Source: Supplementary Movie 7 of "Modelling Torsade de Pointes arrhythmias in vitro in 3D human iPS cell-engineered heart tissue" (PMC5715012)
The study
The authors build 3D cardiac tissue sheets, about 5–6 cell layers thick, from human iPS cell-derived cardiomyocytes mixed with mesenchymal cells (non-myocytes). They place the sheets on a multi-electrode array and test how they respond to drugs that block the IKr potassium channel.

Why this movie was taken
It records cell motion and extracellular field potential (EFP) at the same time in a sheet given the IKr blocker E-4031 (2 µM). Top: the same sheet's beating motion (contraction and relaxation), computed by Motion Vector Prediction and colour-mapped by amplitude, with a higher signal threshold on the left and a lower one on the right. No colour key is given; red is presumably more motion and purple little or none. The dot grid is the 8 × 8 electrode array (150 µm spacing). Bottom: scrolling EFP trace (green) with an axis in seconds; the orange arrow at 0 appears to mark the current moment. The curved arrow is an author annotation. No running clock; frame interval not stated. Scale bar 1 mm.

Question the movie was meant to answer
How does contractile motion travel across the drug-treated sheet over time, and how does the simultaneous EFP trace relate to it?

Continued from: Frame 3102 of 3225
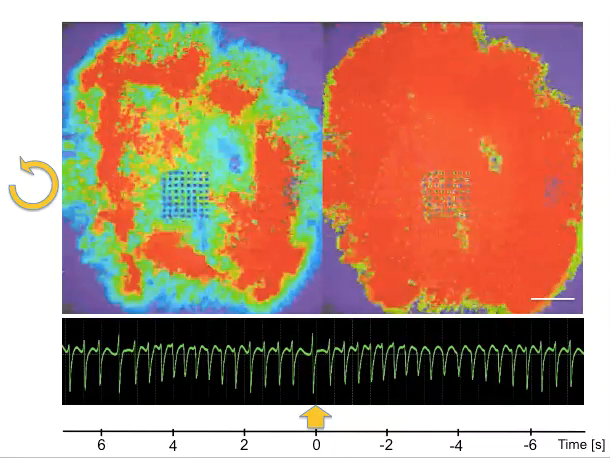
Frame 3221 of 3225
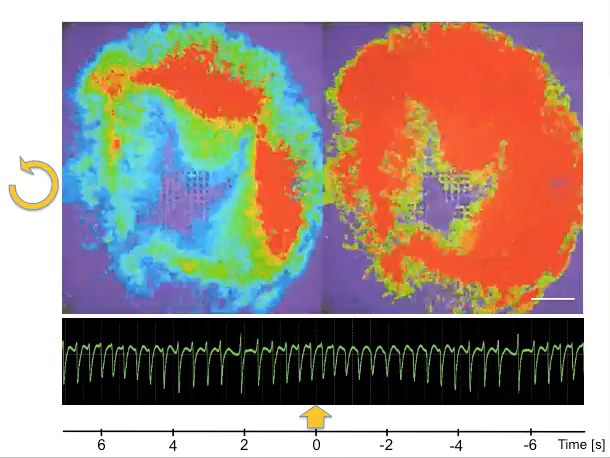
The sheet slips back from its broad beat into fast, asymmetric firing. Over about 2 s, five or six deflections follow the tall spike at roughly 0.35 to 0.45 s. The weaker flank loses most of its strong motion, while the upper margin and strong flank keep moving and muscle over the electrodes stills. As after frame 1422, recovered tissue again fails to hold a synchronous rhythm, probably because uneven refractoriness under IKr block lets the wave block and circle.

The still zone shrinks, shifts, then returns over the electrodes with arms toward the upper margin and both flanks. This resembles a pivot more than the two patches at frame 3102, though balanced pulls remain possible. The patterns are nearly one beat apart, so their drift cannot show direction.

Upcoming deflections soften, regrow and pause before another tall spike. Tall spikes are thus spaced about 5.5, then 7.8 s apart, favouring variable circuit breakdown over a clock-like reset. The movie ends with the arrhythmia continuing; re-entry is supported, but a rapid focus is not excluded.

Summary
Cardiomyocytes in this sheet are presumably coupled by gap junctions, so excitation spreads between cells and calcium entry drives shortening. E-4031 blocks IKr; in other preparations this delays repolarization and makes recovery uneven. Times below come from the frame count, calibrated on trace scrolling.

The sheet began with one large spike at about 0.4 s and motion reaching nearly all its muscle, starting on the lower side. Small irregular waves followed, then rapid firing from about 1.5 s, mostly every 0.3–0.45 s. Motion then formed crescents and rings around a shifting quiet centre, while deflections repeatedly shrank and regrew.

Six times, at about 8.2, 12.1, 23.9, 28.2, 46.6 and 52.0 s, the sheet briefly went partly still and then moved almost as a whole, probably because more myocytes had recovered excitability. Each time fast, asymmetric activity returned within about half a second. The longest stretch without such a beat ran from about 28.5 to 46.5 s, though deflections faded around 37 s. The arrhythmia continued at the end, about 54 s. Re-entry around a drifting core fits best; motion alone does not exclude a rapid focus.

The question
The movie answers this partly. Motion first crosses the sheet broadly (frames 1–8), then appears to circulate around the electrode region. The quiet zone leaves the electrodes, mostly toward the weaker flank and once toward the lower margin, before the broad beats. In most of these, the strong flank moves first, then the upper margin, then the weaker side (frames 721–739, 2766–2773, 3091–3102), in the sense of the authors' arrow. Averaged over 38–46 s, motion also peaks progressively later from the strong flank over the upper margin to the weaker side, assuming two surges per beat; the other half of the circuit could not be resolved. The authors' legend describes a counterclockwise spiral whose centre drifts at 8, 12, 24, 28, 46 and 52 s, matching the six broad beats.

Over 38–46 s motion varies about twice per deflection, as expected if shortening and relaxation both register; the untreated control sheet shows two sweeps per spike. Trace and motion are aligned only to a few tenths of a second. Rapid deflections accompany asymmetric motion. Deflection height only loosely follows the quiet zone's distance from the electrodes, and one trace cannot map activation.

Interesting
First, deflection gaps lengthened to about 0.45–0.7 s around the broad beats. A core that drifts to the margin may be extinguished there, as in models [PMC7840178], giving muscle time to recover before one wave crosses it and re-entry starts again. I am fairly sure of the association, unsure of its cause: the quiet zone also wandered off near 32 s without a broad beat. Voltage mapping with paced pauses would test it.

Second, deflections faded near 18 and 37 s with the quiet zone over the electrodes while strong motion continued around them. A re-entrant core probably lay near the recording site; confidence is moderate, since the correlation is weak overall. Drifting rotors are one proposed source of torsades waveforms [PMC10948600]. Activation maps from all 64 electrodes, plus phase mapping of voltage, would locate any core; a focus would instead show radial spread.

Third, small irregular waves lay between the first spike and rapid firing (frames 1 and 43). They could be afterdepolarizations or weak local activation that triggered the arrhythmia; confidence is low. Voltage and calcium imaging at onset, with and without an L-type calcium blocker, could separate these.

